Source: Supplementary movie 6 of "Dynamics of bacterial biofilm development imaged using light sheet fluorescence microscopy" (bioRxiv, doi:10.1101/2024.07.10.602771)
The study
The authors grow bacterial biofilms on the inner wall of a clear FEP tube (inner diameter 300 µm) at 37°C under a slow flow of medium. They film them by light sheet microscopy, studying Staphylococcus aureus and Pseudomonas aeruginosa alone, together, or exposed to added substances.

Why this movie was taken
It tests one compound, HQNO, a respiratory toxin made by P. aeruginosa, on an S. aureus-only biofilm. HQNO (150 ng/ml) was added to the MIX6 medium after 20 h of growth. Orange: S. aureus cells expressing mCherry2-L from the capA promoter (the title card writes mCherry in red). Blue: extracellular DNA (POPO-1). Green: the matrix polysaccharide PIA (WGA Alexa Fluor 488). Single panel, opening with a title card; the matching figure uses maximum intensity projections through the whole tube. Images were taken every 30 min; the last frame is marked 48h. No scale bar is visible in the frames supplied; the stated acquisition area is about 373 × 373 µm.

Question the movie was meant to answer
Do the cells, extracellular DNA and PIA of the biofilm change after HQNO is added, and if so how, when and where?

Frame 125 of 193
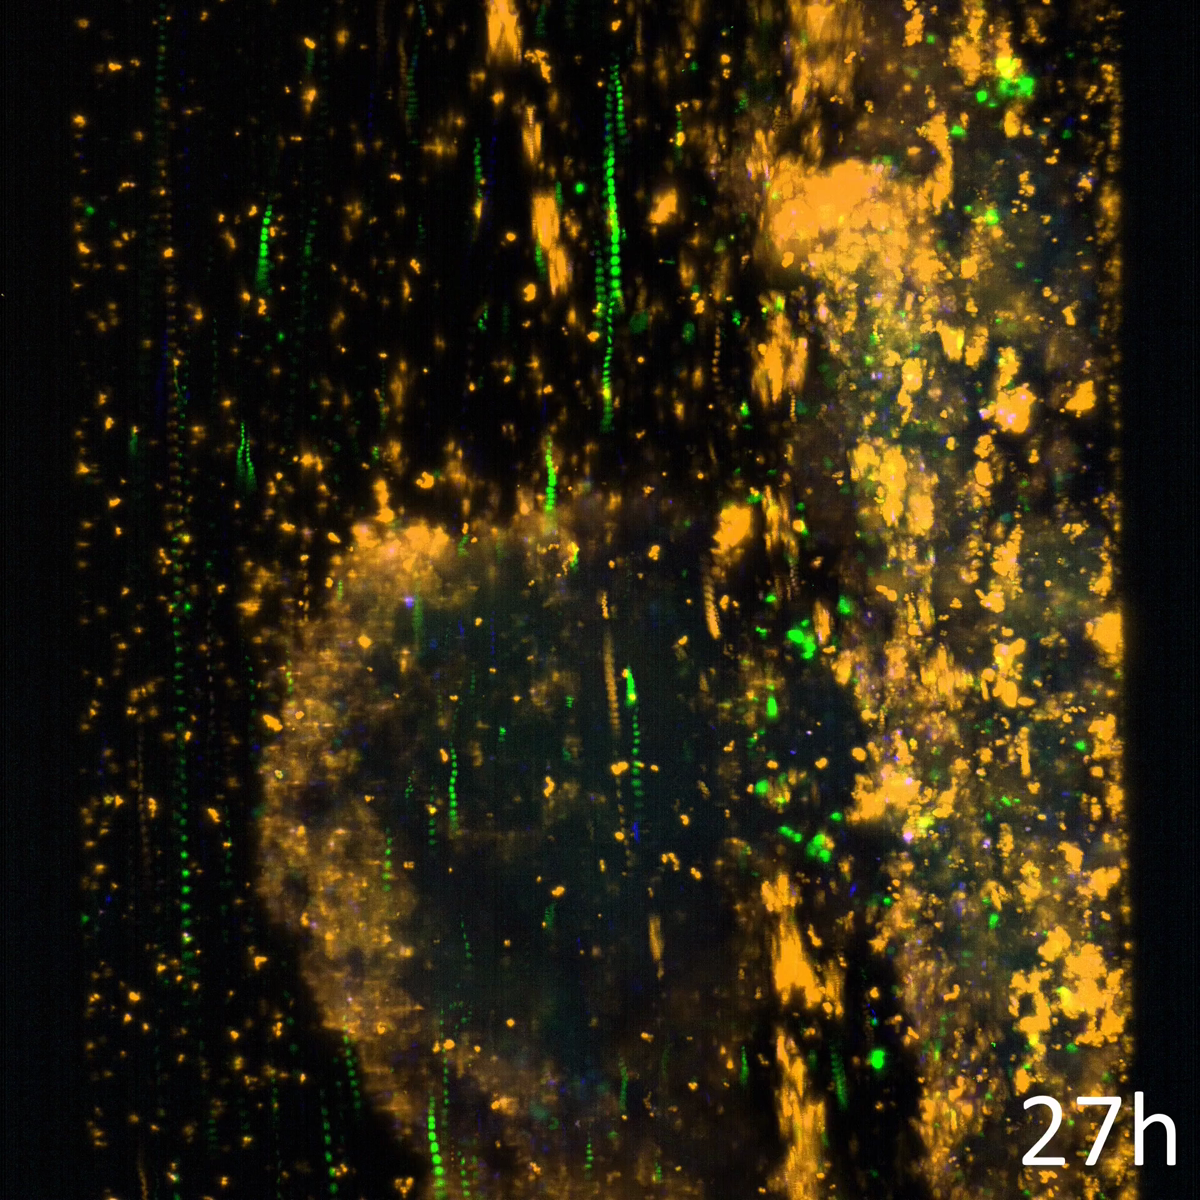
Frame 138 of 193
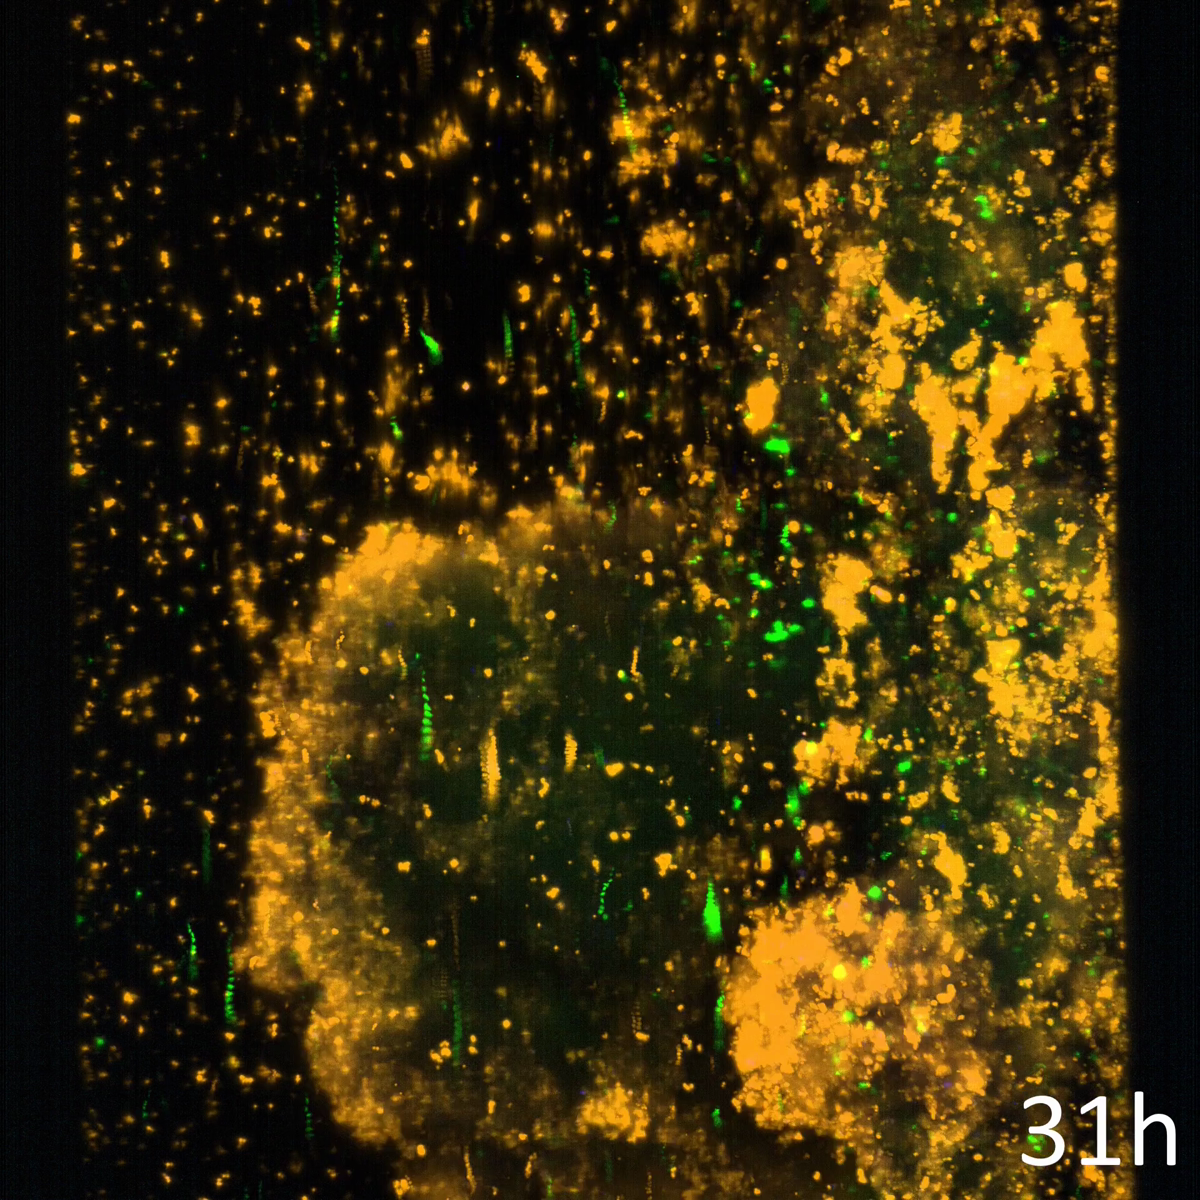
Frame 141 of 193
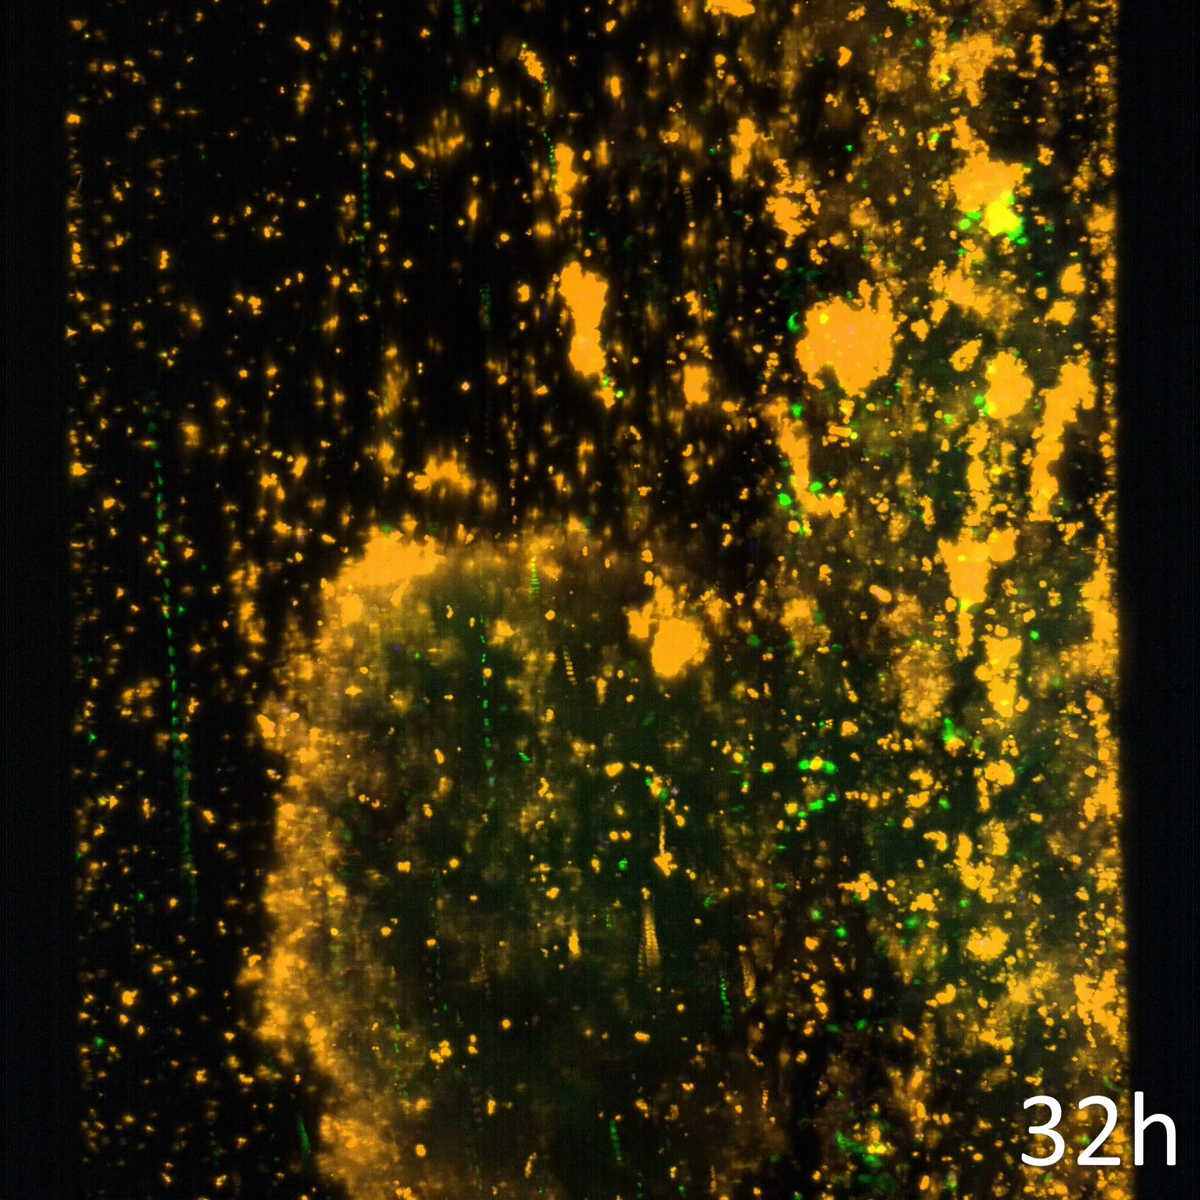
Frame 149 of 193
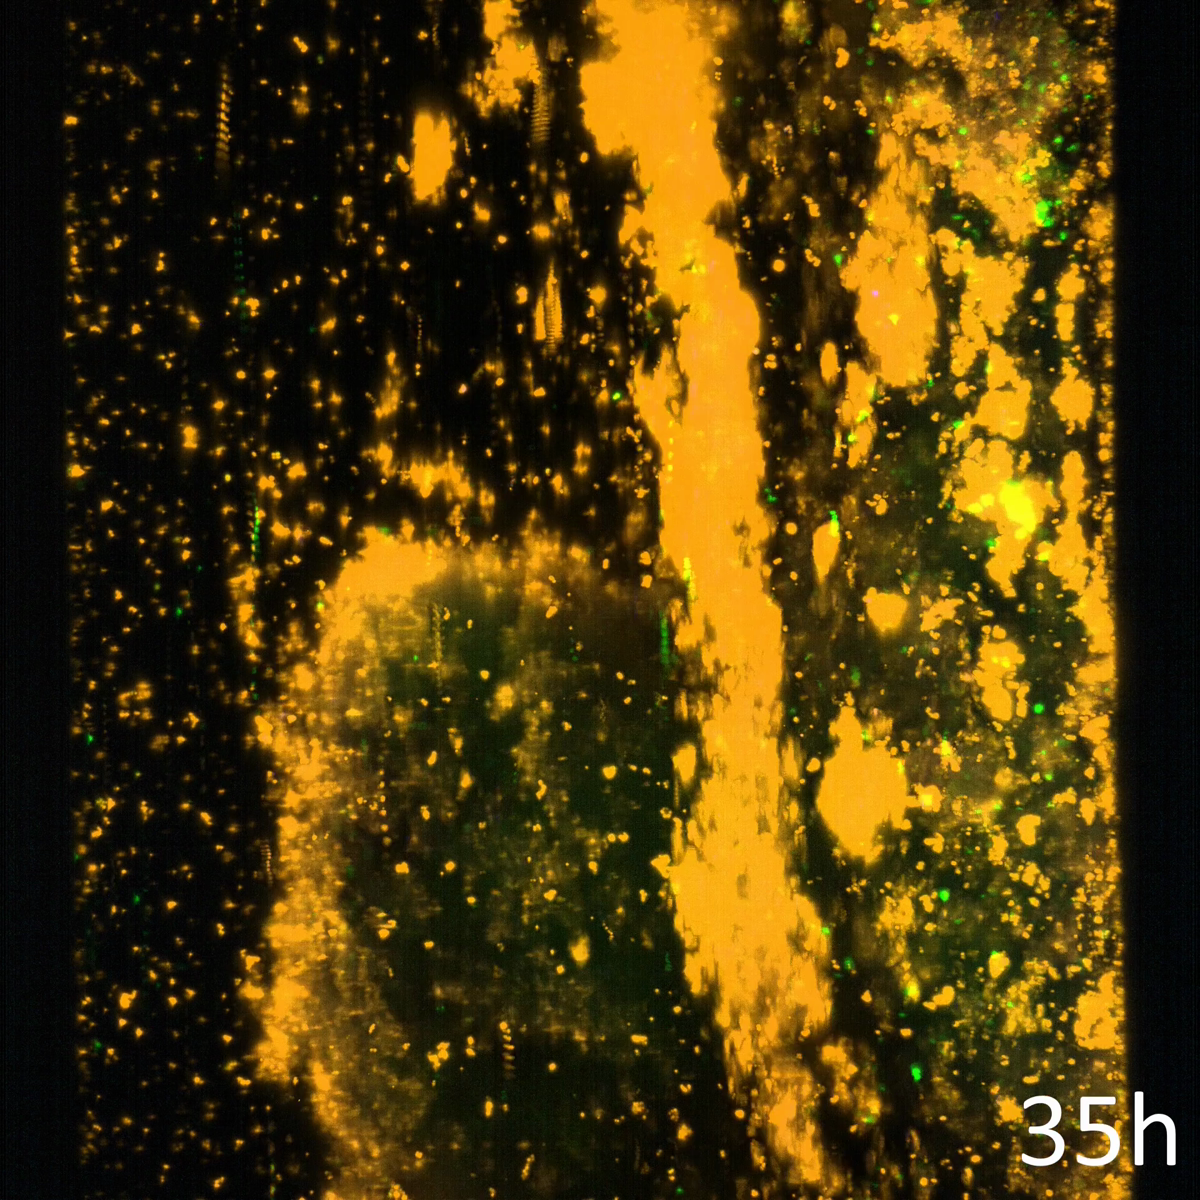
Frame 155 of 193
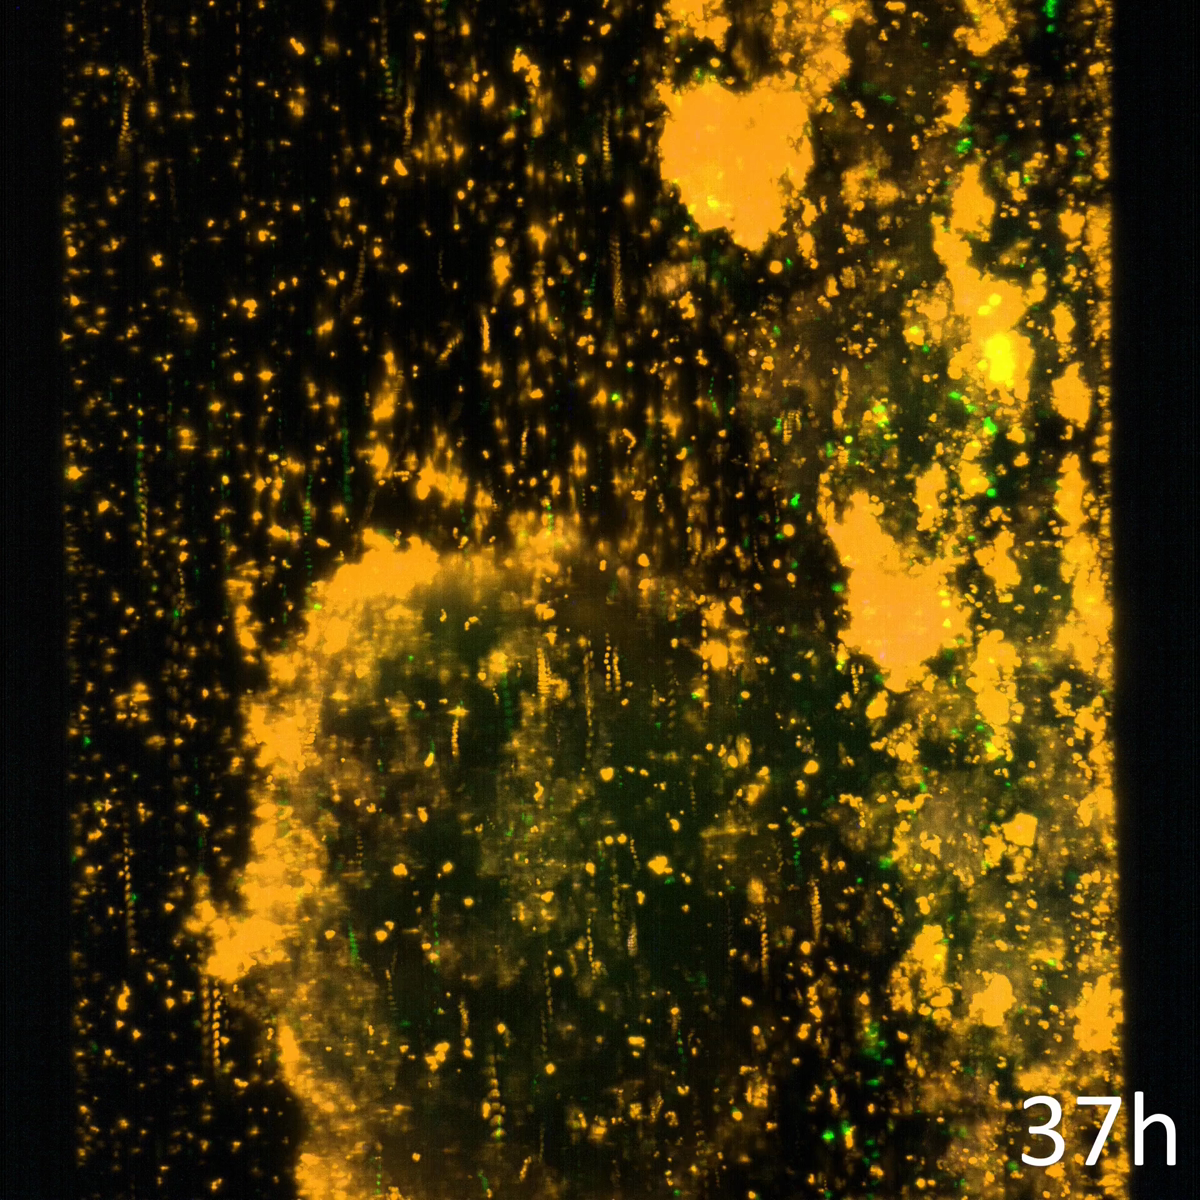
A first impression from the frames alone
A long-lived WGA-rich patch traces slow, uneven creep of the wall colony for many hours before the biofilm fails. A WGA- and mCherry2-L-positive patch can be followed, with probable identity, along the same wall lane from about 27 to 41 h. On the contact sheets it moves roughly 200 µm downstream in unequal steps, including an upstream reversal at 37 h. By 43 h the surrounding sheet slides while some marginal clumps stay fixed. Soft viscoelastic solids often creep before they rupture (established knowledge), so the 44 h sloughing may be the end of a failure that began many hours earlier (inference). Creep rate might then predict sloughing, and would give a graded measure of any HQNO effect on adhesion.

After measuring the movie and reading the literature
Creeping, recoiling bacterial clump before biofilm washout
A stained bacterial clump moved about 0.19 mm net along the tube in stops, starts and reversals before the Staphylococcus biofilm washed away, but its speed gave no usable warning of that washout.

The prediction fails its available tests: neither the patch nor the colony accelerates steadily before the washout, and one collapse could not validate a predictor anyway. No 3D stack or pump record was available.

What is seen is still real. A WGA-rich patch is located in 31 of 32 half-hourly images from 27.5 to 43 h. It goes 190 µm net downstream over a 372 µm path, with 9 of 30 steps upstream. Companions support one identity to about 40 h; afterwards it breaks up and is only probable. The wall stays still: none of 32 intervals shows substantial left-wall motion.

The first reader placed the patch on the wall colony. It lies in a separate lane along the right wall, and its steps do not correlate with those of the colony margin. The colony does move: 25 of 30 testable intervals are mainly downstream. Movement was present before HQNO, partly growth, and slowed from about 5 µm/h at 28-32 h to about 1 µm/h at 38.5-42 h, with a rise in the last three noisy intervals. The untreated movie has the same downstream bias, in 36 of 47 intervals, and the diluted conditioned-medium section in 28 of 37. There is thus no sign of an HQNO-specific effect, although rates were not compared.

One event suggests elasticity. At 37 h lane and colony spring upstream together, the patch by 32 µm and the colony by a median 6 µm; the colony's shift is largely undone half an hour later. In the upper four bands recoil grows away from the upstream edge; in the lower two most tiles did not follow. This is 1 of 32 intervals, and the other 8 of 9 patch reversals have no matching colony recoil. Rolling or collision explains those as well or better. What removed the load is untested; particles still streak through that frame. Small similar excursions occur once in each of the other two movies opened, without a drift control.

The paper describes disintegration and shows stills in Fig. 8e; it does not measure motion. Its 14 h disagrees with the movie clock, about 24 h after the stated addition. The nearest opened paper already shows creep, recoil and failure in other bacterial streamers. What remains new is one S. aureus tube with long irregular creep and one joint recoil. Replicate 3D stacks with pressure logged, treated and untreated, would decide whether it means more.

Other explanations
1. Rolling, hopping or collision of a loosely tethered clump. Fits the 8 of 9 reversals with no colony recoil; about 45% as the main mode of patch travel. Projections cannot show rotation. 
2. A succession of packets. A second WGA packet enters from 34 h and spots multiply after 40 h. Under 10% before frame 165 (persistent companions); about 40% after 168. 
3. Stage, tube or focus drift. Rejected at 27.5-43.5 h in this movie. Drift of about 2.5-7 px per interval from 16.5-19.5 h (15.5 px in the first interval) was subtracted. Not excluded for the small excursions in movies 1 and 5. 
4. Growth moving the margin. Plausible part of the steady downstream motion, especially at 16-24 h; cannot explain a reversal undone in 30 min. 
5. Flow or pressure disturbance at 37 h, or release of a large clump. About 60% and 30%; untested. 
6. HQNO weakens adhesion. No support: movement precedes HQNO and an untreated tube has the same bias. Rates were not compared quantitatively between tubes.

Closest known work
NEAREST, opened (passages): PMC4997318. Streamers in slow flow creep, fail by local necking and recoil when flow is stopped. Differs: P. fluorescens and P. aeruginosa floc streamers on pillars, minutes, and deformation ends in the failure. Left as new: creep and one unplanned joint recoil in one S. aureus tube biofilm over 16 h, without an acceleration before collapse. 
PMC8352988, opened (passages): simulated viscoelastic biofilm deforming and migrating in shear; relaxation time 18 min. Same physics, no experiment. 
PMC11735801, opened (passages): leaning B. subtilis microcolonies with streamers in laminar flow; no creep-to-collapse track. 
PMC12844980, opened (passages): S. aureus growth, exodus and regrowth by surface coverage; no displacement. 
PMC9544383, abstract only: model of deformation, recovery and detachment. 
PMC6637047, opening only: shear and S. aureus microcolonies that break off. 
Lead from memory, not found by title search: Rupp 2005, viscoelastic S. aureus biofilm and rolling migration; if as recalled, it would narrow the novelty further.

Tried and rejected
Drift as the source of patch motion: rejected. Patch acceleration: not found. Colony acceleration: not found; it slowed to 42 h. Patch as proxy for colony creep: rejected, steps uncorrelated. Viscoelastic recoil as the general cause of patch reversals: not supported, 1 of 9. HQNO-specific creep: no support. Flow speed from streaks: by eye only, inconclusive. A single lane velocity by block matching: too heterogeneous. First script failed on a missing module.

